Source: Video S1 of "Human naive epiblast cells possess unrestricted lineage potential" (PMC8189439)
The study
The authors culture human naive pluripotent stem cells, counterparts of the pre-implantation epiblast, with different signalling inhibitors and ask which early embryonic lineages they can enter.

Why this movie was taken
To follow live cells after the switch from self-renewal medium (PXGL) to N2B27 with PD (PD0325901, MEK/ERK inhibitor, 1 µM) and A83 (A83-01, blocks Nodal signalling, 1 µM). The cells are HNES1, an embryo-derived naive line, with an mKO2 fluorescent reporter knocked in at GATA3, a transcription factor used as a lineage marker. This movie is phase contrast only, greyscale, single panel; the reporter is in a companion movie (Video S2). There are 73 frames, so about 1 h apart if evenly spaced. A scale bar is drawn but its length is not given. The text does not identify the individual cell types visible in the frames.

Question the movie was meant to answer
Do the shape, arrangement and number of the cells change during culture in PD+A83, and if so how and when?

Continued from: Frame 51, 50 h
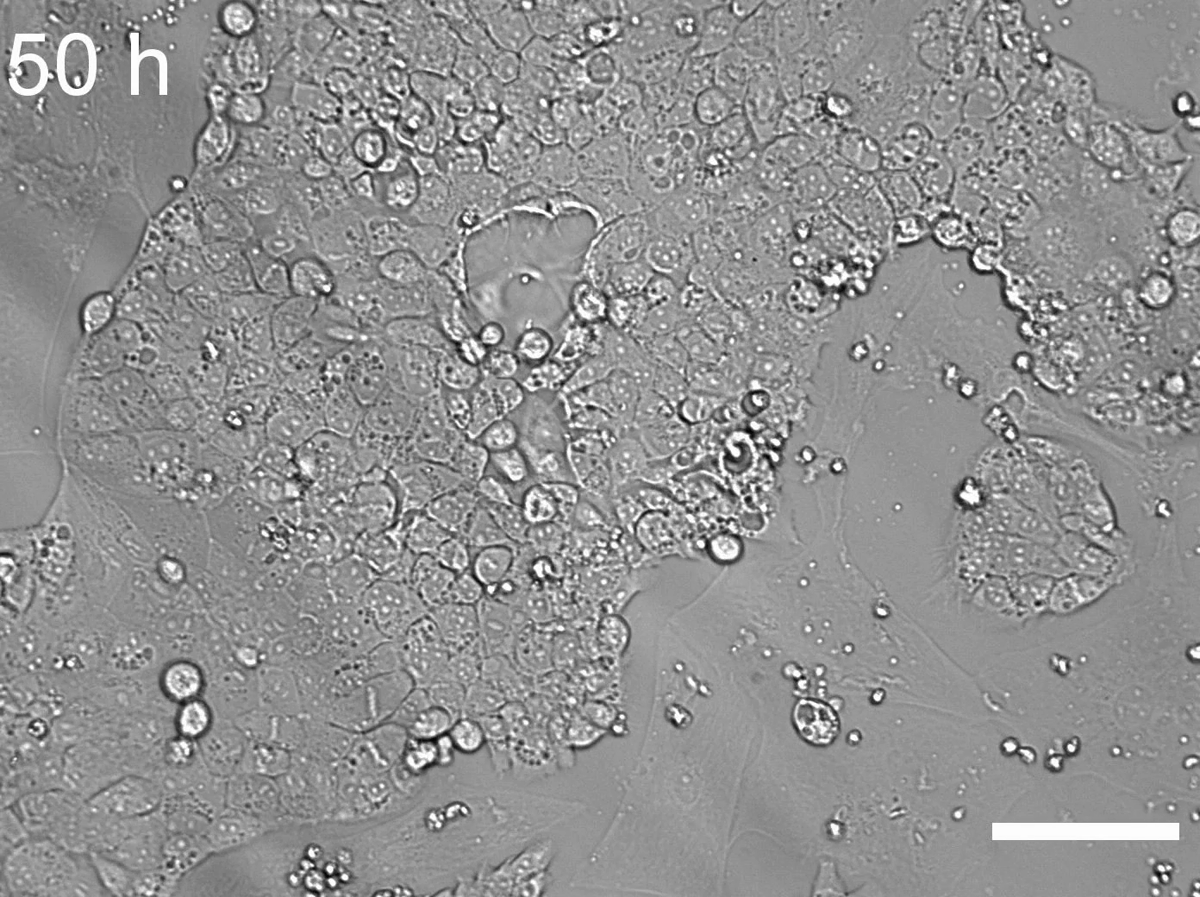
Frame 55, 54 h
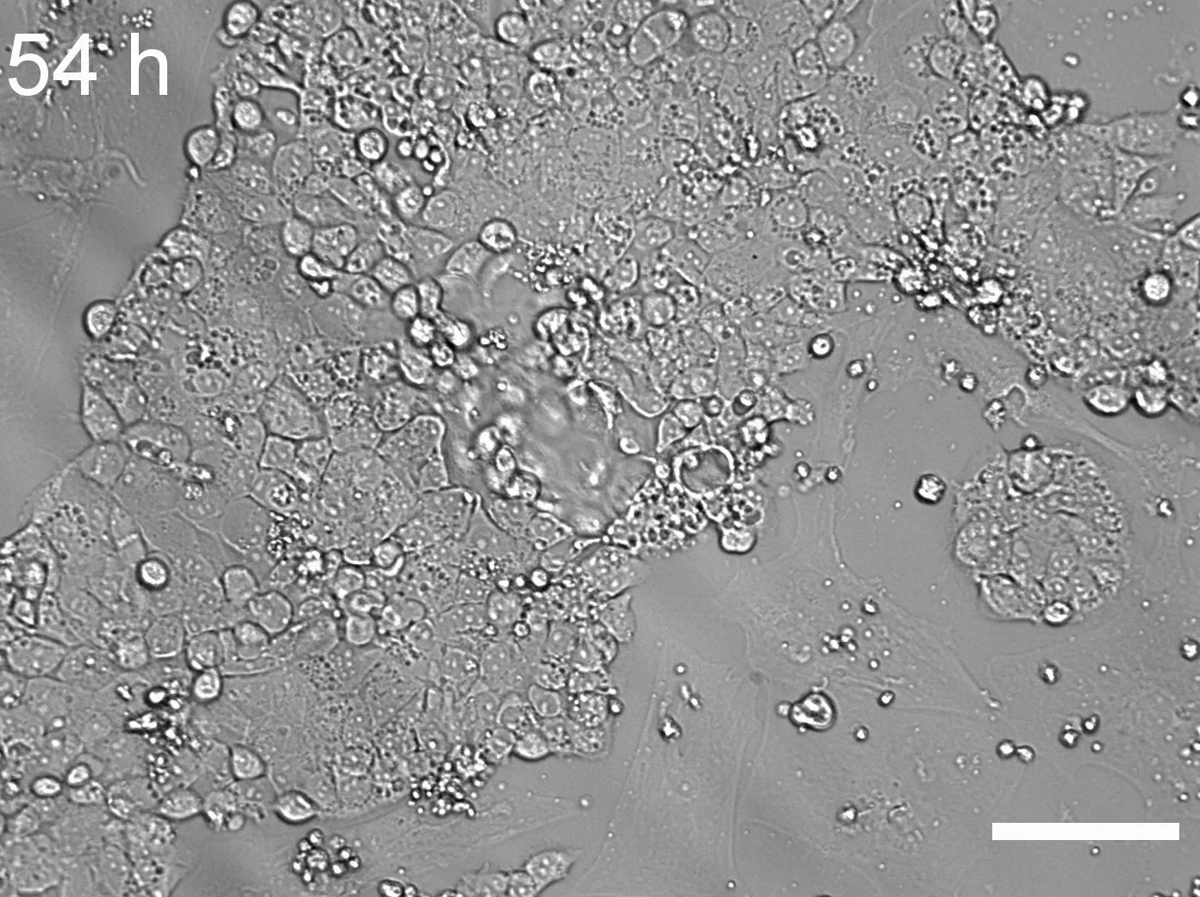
The sheet is now breaking and resealing at the same time, and its cells are growing less alike. Cells above the central hole move back over it. A round pocket forms at its upper rim by 51 h, stands apart by 52 h and is gone by 54 h, either a pinched-off gap that resealed or a fluid-filled vesicle that collapsed. Meanwhile the lower opening widens toward the sheet's right margin, and blurred bodies in it suggest cells peeling up out of focus, probably through contraction and lost adhesion.

At that margin, beside vesicle-packed cells, the ring-walled cavity that opened at about 50 h swells to nearly one and a half times its 51 h diameter by 54 h, with a body held inside. In the companion reporter movie its wall stands out as a ring of GATA3-positive cytoplasm from 51 h. Naive cells in PD+A83 also form GATA3-positive fluid cysts in suspension (PMC8189436), so polarised fluid transport is a good explanation here, though a vacuole swelling within one cell could look similar. Strings of rounded cells left of the hole suggest weakened cell contacts, while flatter cells remain above it.

The detached pair at lower left gives way to fragments by 53 h, supporting death; debris also builds up at the right-hand notch. The right-hand island stays compact and rounded.

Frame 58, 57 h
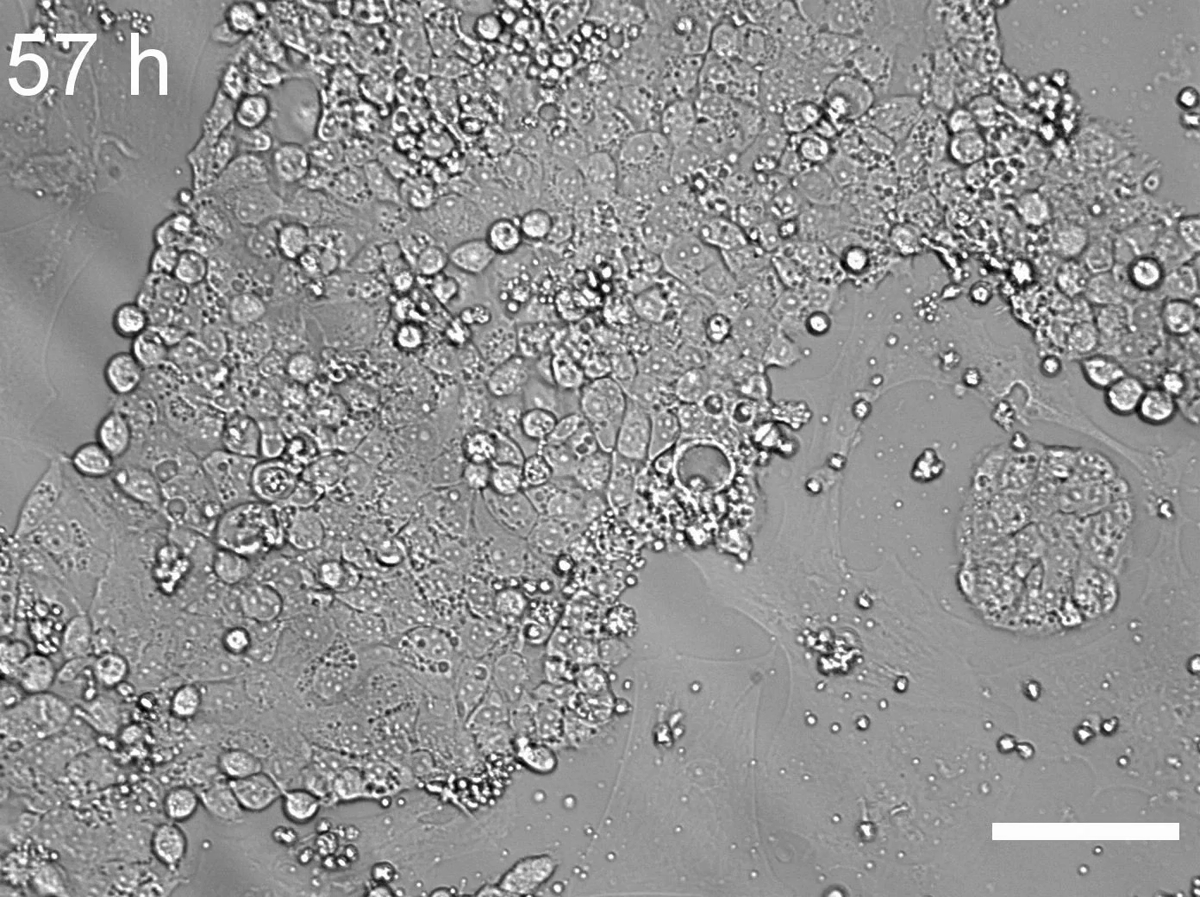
The sheet closes its central opening mostly within one hour: between 54 and 55 h the gap and its blurred bodies are largely replaced by in-focus cells, leaving a small clear patch that cells nearly fill by 57 h. Division is too slow for this, so the cells probably relaxed contraction and respread. Alternatively, the blurred bodies were cells lifted over trapped fluid that settled back as a blister collapsed, so my 54 h reading of peeling is less secure. Cells to the left flatten at the same time, losing crisp borders and exposing nuclei, although focus may contribute.

Relaxation is not uniform. A new opening widens near the upper left edge, and rounded cells line the left margin, consistent with weakened adhesion. By 57 h several cells inside the sheet hold large refractile inclusions, possibly engulfed dying neighbours or vacuoles. The round cavity widens slightly more, reaching about one and a half times its 51 h diameter, with a body still inside and a GATA3-positive wall in the companion reporter movie. Steady swelling supports fluid accumulation over a passive gap between cells. The right-hand island briefly shows its nuclei at 56 h but stays cohesive.

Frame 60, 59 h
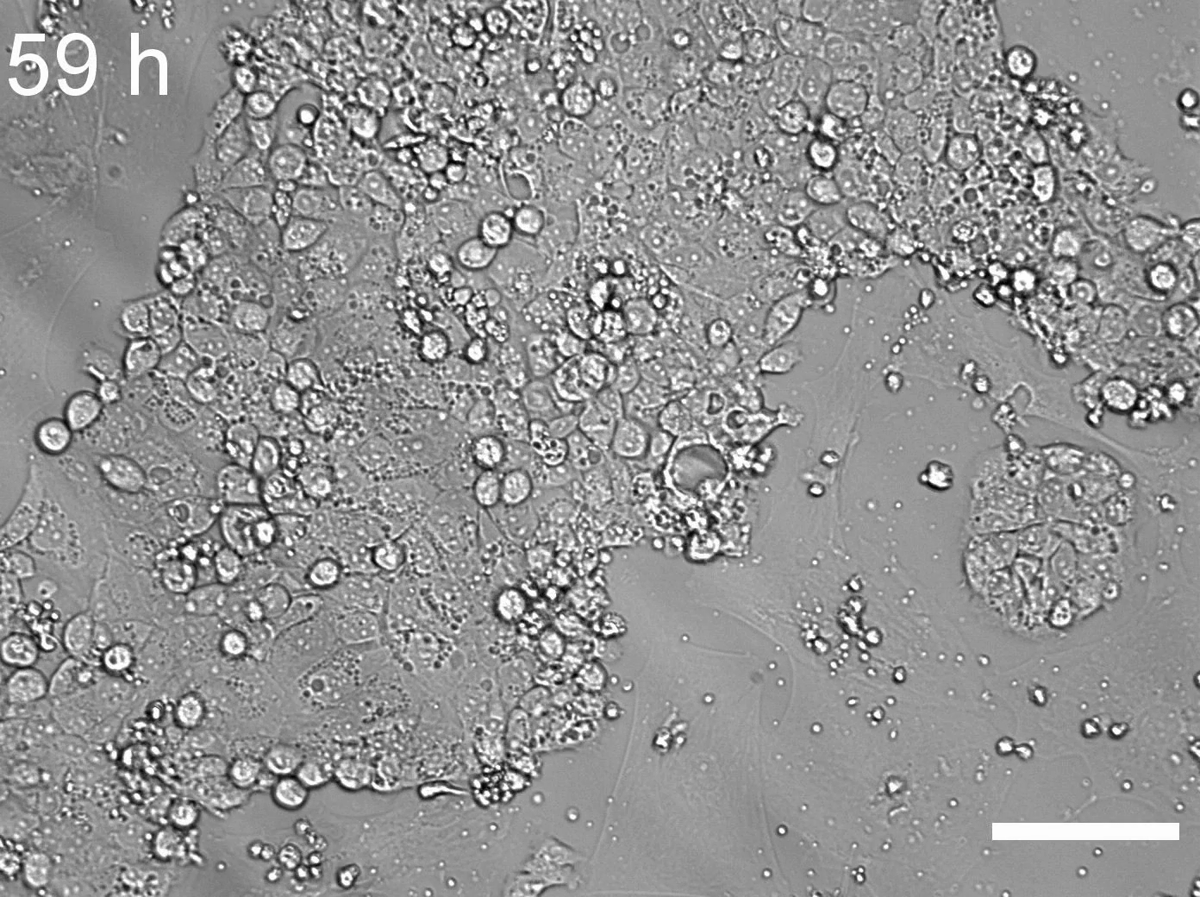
The sheet is sealing its interior while its margins keep changing grip. Cells have filled the last clear patch of the central opening, and several there now show crisp shared borders, so closure has held. The upper-left opening narrows as neighbours crowd in around a round body, probably a dying or detached cell.

Along the left margin, much of the string of rounded cells gives way to flatter, polygonal cells reaching outward, while a rounded pair remains at the edge. At least part of the weakened adhesion I read there at 57 h was therefore probably reversible. On the right, two leaf-shaped cells stand out from the notch, probably loosening from neighbours or crawling outward.

Two rounded trios inside the sheet stay rounded for the full 2 h, so mitosis alone is an incomplete explanation. Refractile cells accumulate at the lower right margin, suggesting continuing detachment or death. The cavity persists but becomes less circular, perhaps as tension in its wall changes. The right-hand island tightens slightly, with deeper internal clefts.

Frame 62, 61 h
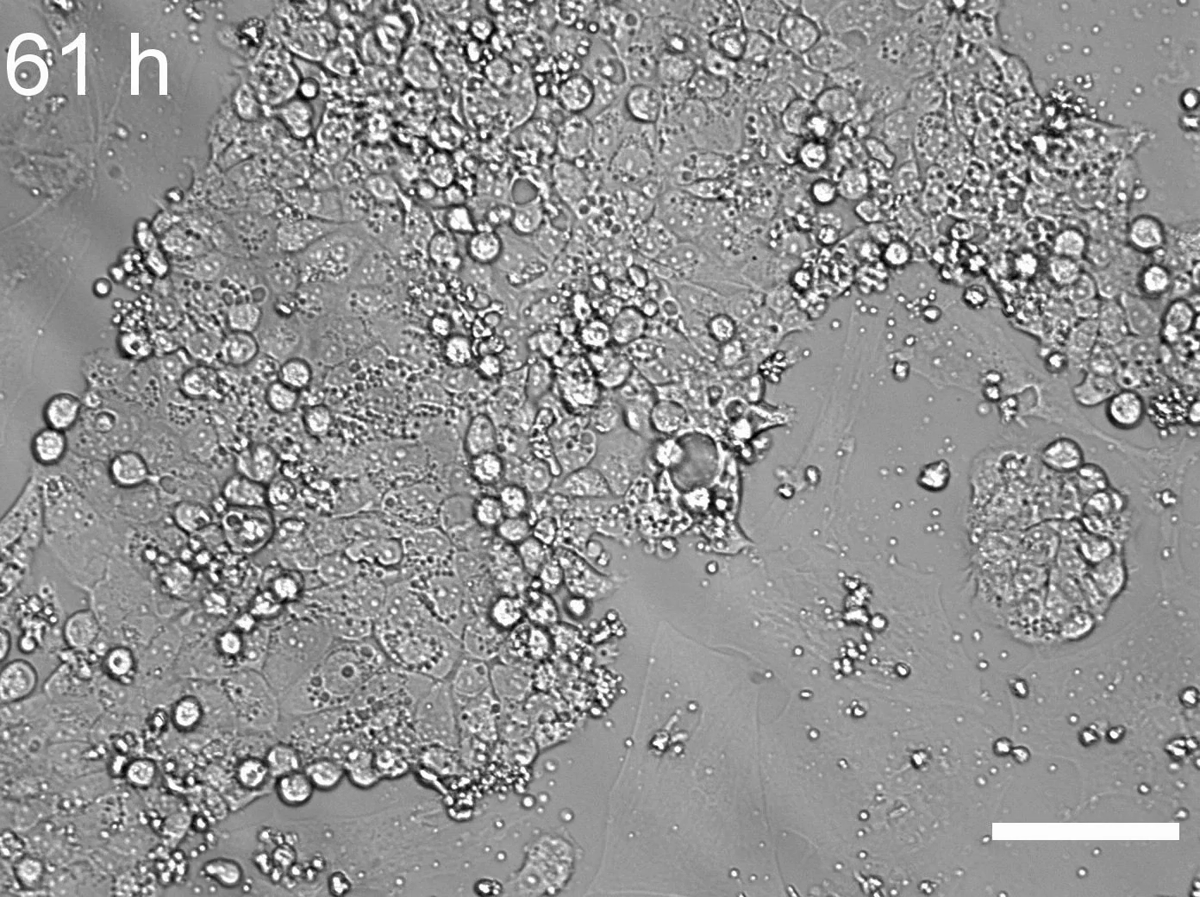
The sheet's cells are sorting into two behaviours: many flatten and hold together while others round up among them. In the lower interior, broad polygonal cells now show large nuclei with clear nucleoli, and the upper-left opening fills in by 61 h, so closure continues. Along the left margin the outcome is worse: cells that were rounded or granular at 59 h break into refractile beads by 61 h, probably by apoptosis, so the recovery I read there was only partial. At the right notch, the two leaf-shaped cells leave their positions by 60 h. One probably respread into the sheet, while a refractile cluster beside the other's former place suggests fragmentation.

Rounded cells now form a column running from the central trio to the lower right margin, probably where contacts or substrate grip are weaker. The upper trio loses its form, leaving one smooth rounded cell, and I see no clear daughter pairs. The cavity persists; in the companion reporter movie the thick bodies against its wall are among the most strongly GATA3-positive, so they are probably cells of the colony rather than loose debris.

The right-hand island becomes asymmetric: cells along its outer side round into bulging, smooth bodies from 60 h, while the opposite side stays flat and granular. This could be local contraction or an early loosening.

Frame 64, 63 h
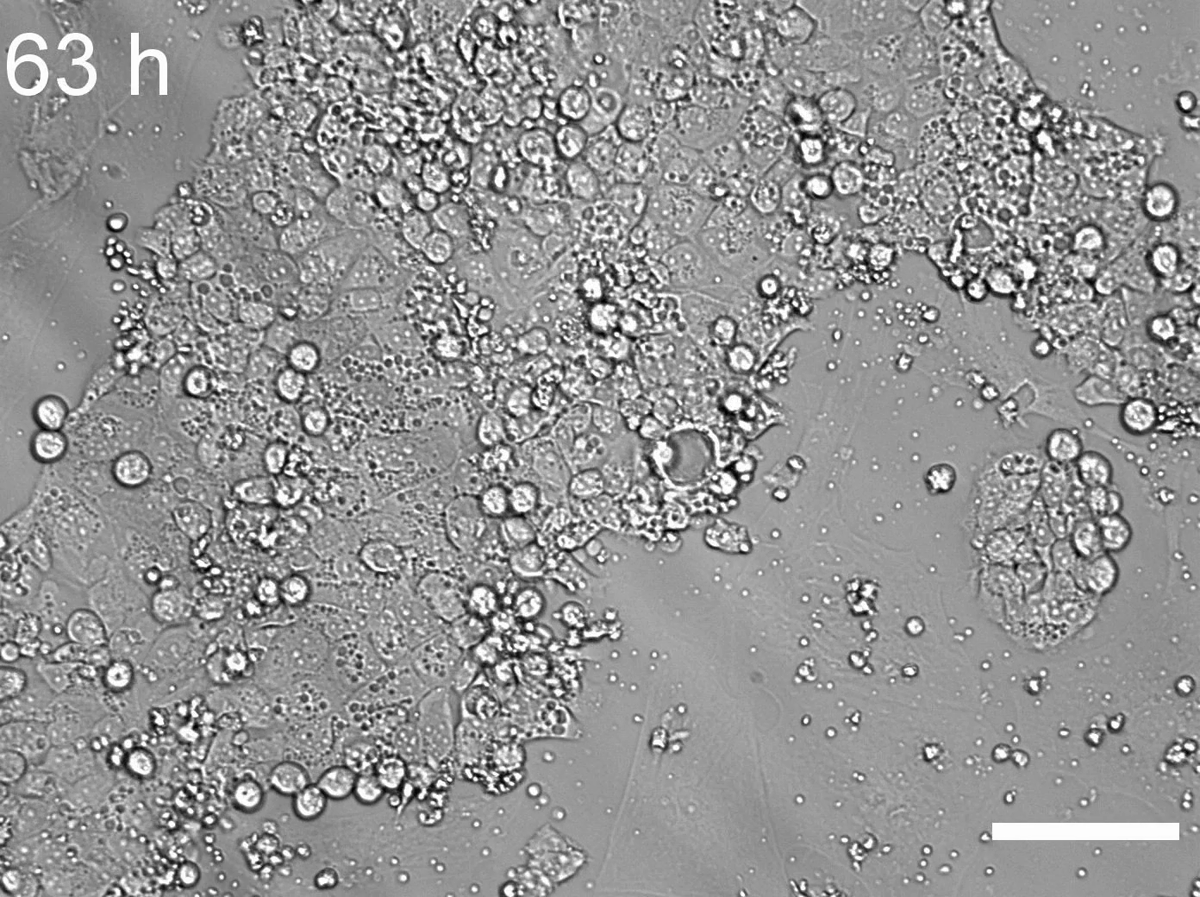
The right-hand island is now coming apart along one side. Its bulging outer cells round progressively through 62 h and by 63 h form a string of nearly separate spheres, while the opposite side stays flat and granular. That favours the loosening I considered at 61 h. These neighbours probably lose cell-cell and substrate adhesion while their cortex contracts; simultaneous mitosis is unlikely, since they stay rounded without clear daughter pairs.

The sheet shows the same split. Beside the cavity, cells flatten and expose nuclei, and part of the rounded column gives way to flatter cells, while its lower end gathers into a refractile cluster as the nearby margin retracts. The rounded cells along the bottom margin persist, again arguing against brief mitotic rounding.

The cavity becomes rounder again, so its distortion was reversible, probably as wall tension shifted. A pointed extension below it pulls in by 62 h, and one angular cell stands free of the margin by 63 h, probably having lost contact with its neighbours. In the companion reporter movie both the island's outer spheres and its flat side carry GATA3 signal, so rounding does not simply separate cells that entered the programme from cells that did not.

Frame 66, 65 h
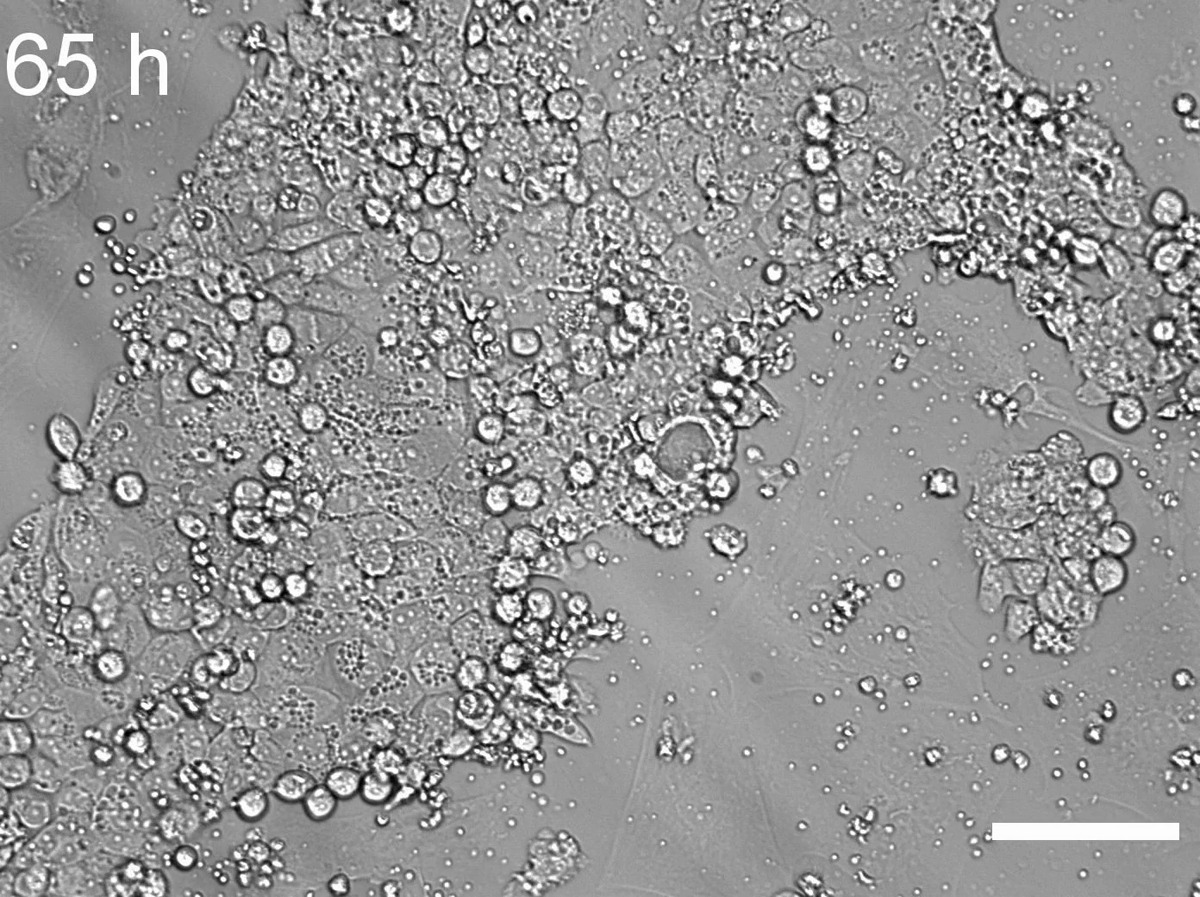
The right-hand island is now losing its grip on both sides. The flat, granular side I contrasted with the bulging cells at 63 h begins to give way at 64 h, when a cleft and a pointed cell appear at its lower end, and by 65 h it has retracted into angular cells with deep clefts. Fewer spheres remain along the outer side, so some have probably detached or rejoined the cluster.

Retraction is also active at the sheet's lower right margin. There, cells pull back by 64 h into refractile bodies and leave tapered spikes pointing at open substrate, probably retraction fibres still anchored by focal adhesions while the cortex contracts. The angular cell that stood free below the cavity rounds up by 65 h, and the small flat group near the bottom shrinks into a granular clump, so weakly connected cells keep faring worst.

Sheet cells farther inside stay flat and polygonal, several with distinct clusters of dark round inclusions, possibly lipid droplets or vacuoles. The cavity persists, squared off at 64 h and round again at 65 h, probably as its wall is pulled and released. Rounded cells along the bottom still show no clear daughters. GATA3 signal in the island keeps rising in the companion reporter movie, so its loosening occurs within a GATA3-positive group.

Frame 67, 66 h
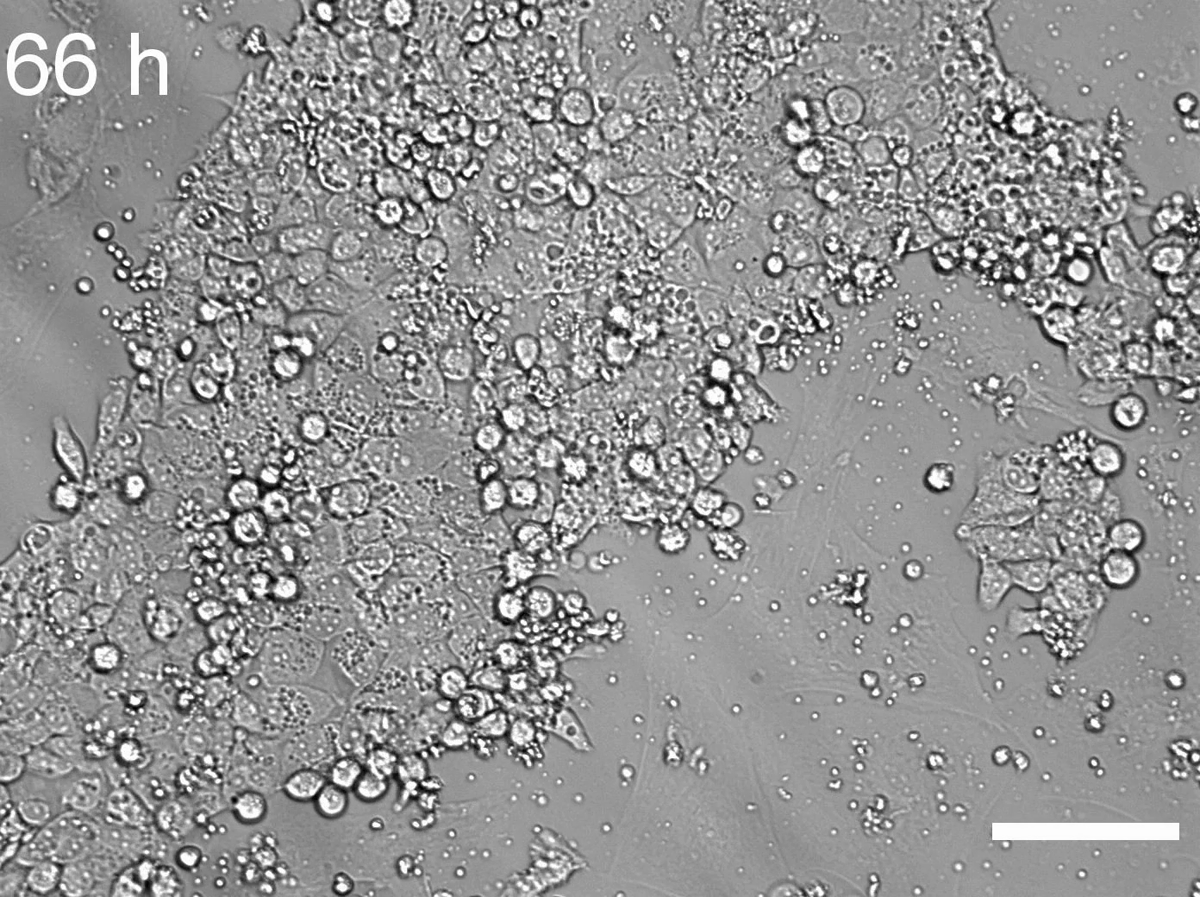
The cavity beside the right margin has collapsed. It had lasted since about 50 h and had swollen, but between 65 and 66 h its round outline disappears, granular and rounded cells crowd the site, and in the companion reporter movie the GATA3-positive ring vanishes in the same hour, leaving one intensely labelled body. Loss within an hour fits a fluid-filled lumen whose wall leaked or ruptured as neighbouring cells contracted; human blastocysts also contract and re-expand in culture, for reasons not yet understood (PMC6334947). With a GATA3-positive wall and earlier swelling, a trophectoderm-like cyst is now the favoured reading. A burst vacuole within one large cell remains possible, since neither pumping nor junctions are visible.

The right-hand island regains some grip: its flat side respreads into a pointed lamella and nuclei reappear, although spheres remain along the outer side and a beaded, probably apoptotic cluster appears at its top. The granular clump near the bottom also extends angular edges again. My 65 h reading of the island losing grip on both sides and of weakly connected cells declining was therefore too one-directional; these cells cycle between contraction and spreading. Meanwhile, more refractile cells gather along the right notch, consistent with continuing rounding or death.

